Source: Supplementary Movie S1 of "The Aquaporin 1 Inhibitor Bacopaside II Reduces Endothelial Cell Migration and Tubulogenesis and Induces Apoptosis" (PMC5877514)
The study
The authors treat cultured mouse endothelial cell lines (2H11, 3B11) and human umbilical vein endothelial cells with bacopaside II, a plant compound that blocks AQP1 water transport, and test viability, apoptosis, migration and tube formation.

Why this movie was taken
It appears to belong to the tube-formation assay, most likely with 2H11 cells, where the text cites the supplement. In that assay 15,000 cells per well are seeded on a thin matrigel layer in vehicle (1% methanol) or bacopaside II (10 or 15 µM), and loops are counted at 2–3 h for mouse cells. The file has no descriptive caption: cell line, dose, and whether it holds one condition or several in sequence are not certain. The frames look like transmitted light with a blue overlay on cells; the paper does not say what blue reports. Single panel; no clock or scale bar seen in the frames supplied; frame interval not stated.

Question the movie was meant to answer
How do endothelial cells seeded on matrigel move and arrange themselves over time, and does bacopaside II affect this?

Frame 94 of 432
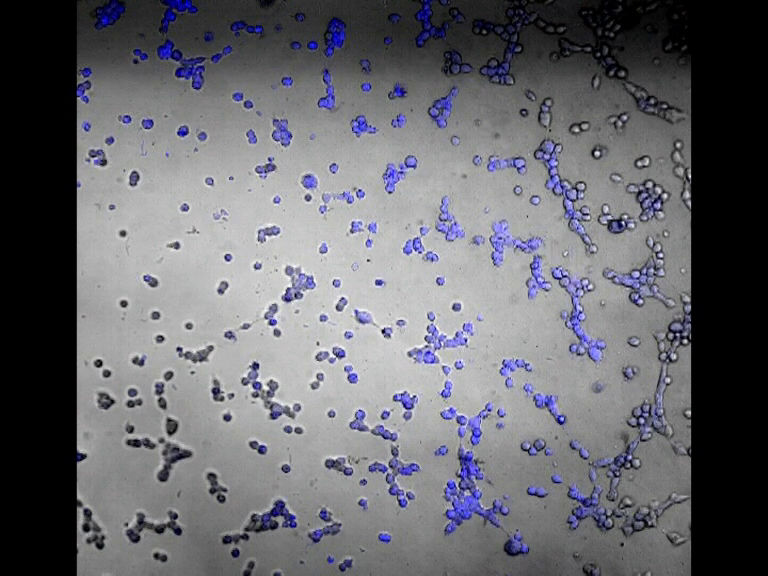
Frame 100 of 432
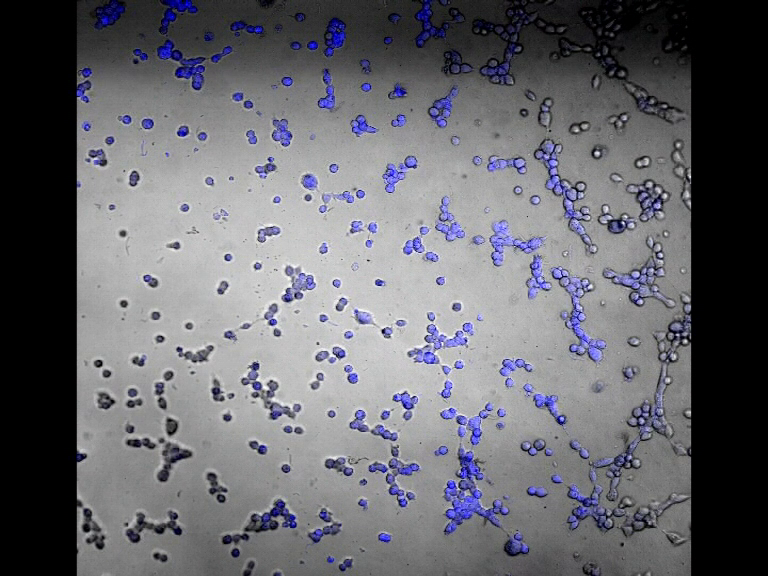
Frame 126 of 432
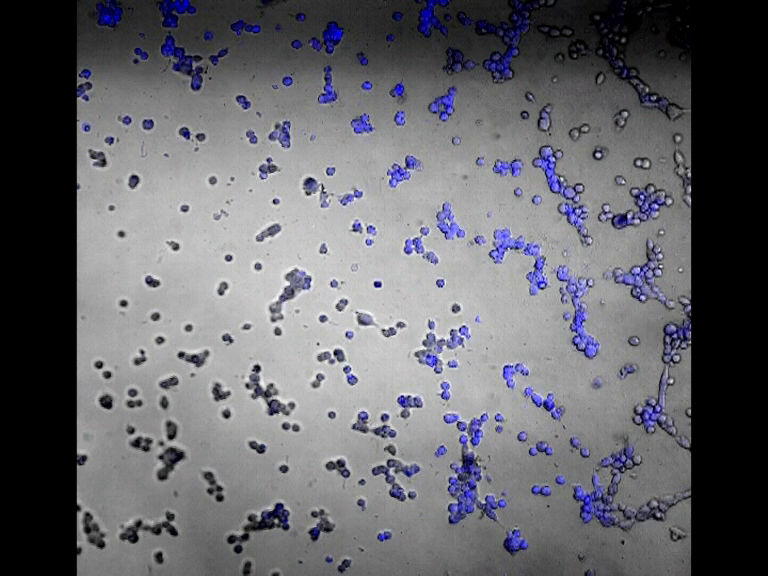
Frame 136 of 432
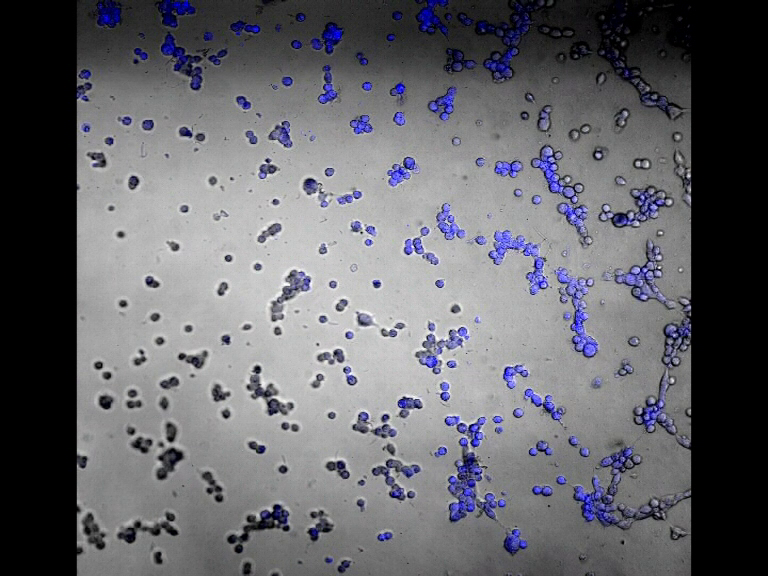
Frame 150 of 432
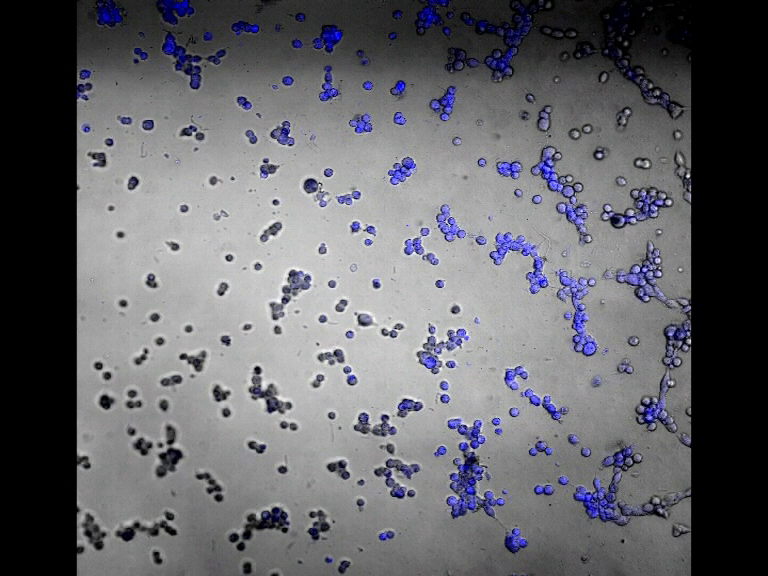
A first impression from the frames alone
Smooth cords turn into berry-like rosettes, so individual cells reappear as the islands form. Around frames 94-136 these groups are tapered cells in cords with partly merged outlines. By frames 204-310 the same groups are heaps of distinct round cells. Aggregates rounding up through strong cadherin adhesion usually compact and lose visible cell outlines. Here, at least at the rim, the outlines return. This weakens the notes' reading that cohesion simply outweighs gel grip. Cells may instead be rounding up one by one (loss of spreading, junction weakening or early death) while still stuck together. Focus could exaggerate the effect.

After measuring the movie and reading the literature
Cell cords ball up, already bumpy beforehand
In one well, cords of blood-vessel-lining cells on gel pull in and ball up into heaps of round cells, but their edges were already about as bumpy beforehand, so cell outlines do not really come back at the rim; why the cords ball up is untested.

The tests that would settle cause (junction and death labels, z-stacks, a vehicle movie) cannot be run here; this is one well and about 70 real images.

Endothelial cells on matrigel spread, pull on one another and line up as cords. In this movie the cords do not last: by frames 200-310 they are compact islands with round cells around the edge. The first reader saw smooth cords turning into berries with cell outlines coming back, and suspected cells rounding singly rather than compacting by adhesion.

The change of shape is real. Right-hand clusters become more compact (solidity 0.65 to 0.83 between frames 94 and 307) and slender arms nearly vanish. One bridge can be followed as it shortens to a spindle, a teardrop, then a rounded rim cell.

The return of outlines at the rim is not there, with one exception. A contour measure that recovers notches in synthetic rosettes shows rims about as notched at frames 94-138 as at 200-301, then slightly flatter. Comparing seven regions, rim roughness was lower later in six and essentially equal in one; notch angle sharpened clearly in one of seven, the triangular cluster. Notch angle is also somewhat blur-sensitive, so small changes would be missed. Round-cell counts hardly change (115 and 118). Many berry cells were already round beads on the cords. What goes is the tapered minority; what darkens is the core. Focus does not explain it on the right, where lone cells stay sharp; the left drifts out of focus.

The cell-by-cell idea survives weakly. Of 13 free objects tracked on the right, 7 became rounder, 1 less round and 5 did not change, before the islands formed (p = 0.03), yet only 3 of 6 elongated ones became round. On the left 10 of 26 became slightly rounder, and 0 of 8 elongated ones became round. I infer loss of gel spreading with cohesion kept, because islands fuse, but this is a reading of shape and not a tested mechanism. Death as the main driver is less likely: the paper's flow data give 5% apoptotic 3B11 cells at 10 uM against 4% in vehicle, in monolayers.

Fig. 6B's '10 uM, 3B11' panel appears to be this field near frames 126-145, so line and dose can be inferred although the text cites the supplement for 2H11. The paper says such cells cluster 'without any capacity to form tubes'; the movie shows transient cords first. Later rounding is not described. Round clusters and network disintegration on Matrigel are known, as is aggregate compaction. A drug effect cannot be told from normal regression. The berries are mostly ordinary balling-up, and the premise of reappearing outlines mostly fails.

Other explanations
1. Ordinary cohesion and contraction beating gel grip, then compaction (about 55%; overlaps with the best explanation). For: solidity rises, area falls about 20%, late rims flatten. Against as the sole cause: some free cells round too, 7 of 13 on the right. 
2. Junction weakening (about 15%). Predicts sharper notches and shedding; seen in 1 of 7 regions for notch turning; islands otherwise fuse. No junction label, so not excluded. 
3. Early apoptosis (about 15%). Debris and a few grainy cells are present; Fig. 3C gives 5% apoptotic 3B11 cells at 10 uM versus 4% in vehicle, but in attached monolayers. No death marker here. 
4. Focus illusion (about 5% on the right; a likely factor on the left): right-hand sharpness does not worsen, and blur at 307 lowers rim RMS and notch count rather than raising them. Mounding can still make rim cells stand out against a dark core. 
5. Drug effect versus normal late regression of a matrigel network: cannot be separated without vehicle.

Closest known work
Nearest: PMC5877514 (opened; the source), which reports small aggregates at 10 uM and prints a still of what appears to be this field; no time course or rim shape. Next: PMC9600603 (opened passages): HUVEC on Matrigel form compact round clusters joined by strained tubes and become unstable and disintegrate after 24 h; same kind of end state, different cell, slower, no drug. PMC6361217 (opened passages): aggregation then compaction of spheroids, driven by E-cadherin, actin and microtubules; similar logic, epithelial and off the matrix. PMC6515555 (opened passages) and PMC8148107 (opened passages): related drugs reduce loop counts; no rosettes in the passages read. Other hits of six searches read as titles/openings only. Left as new: only the time course in one well (transient cords, rims bumpy throughout, late compaction).

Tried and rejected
First notch count (closing-based): flat until 307, then lower; it found nothing in synthetic rosettes, so discarded. Wide texture mask smoothed the rim; replaced. First small-object aspect ratios let in doublets (1.48 to 1.12); repeated with tighter limits (1.27 to 1.12) and then by tracking, each time giving a weaker claim. Fall in pooled free-object aspect ratio as a field-wide event: rejected, since the left shows little. Blur test of the final rim metric completed; it shows median turning is not blur-proof. Core-cell density rests on few peaks; not used. Blue signal not interpreted.

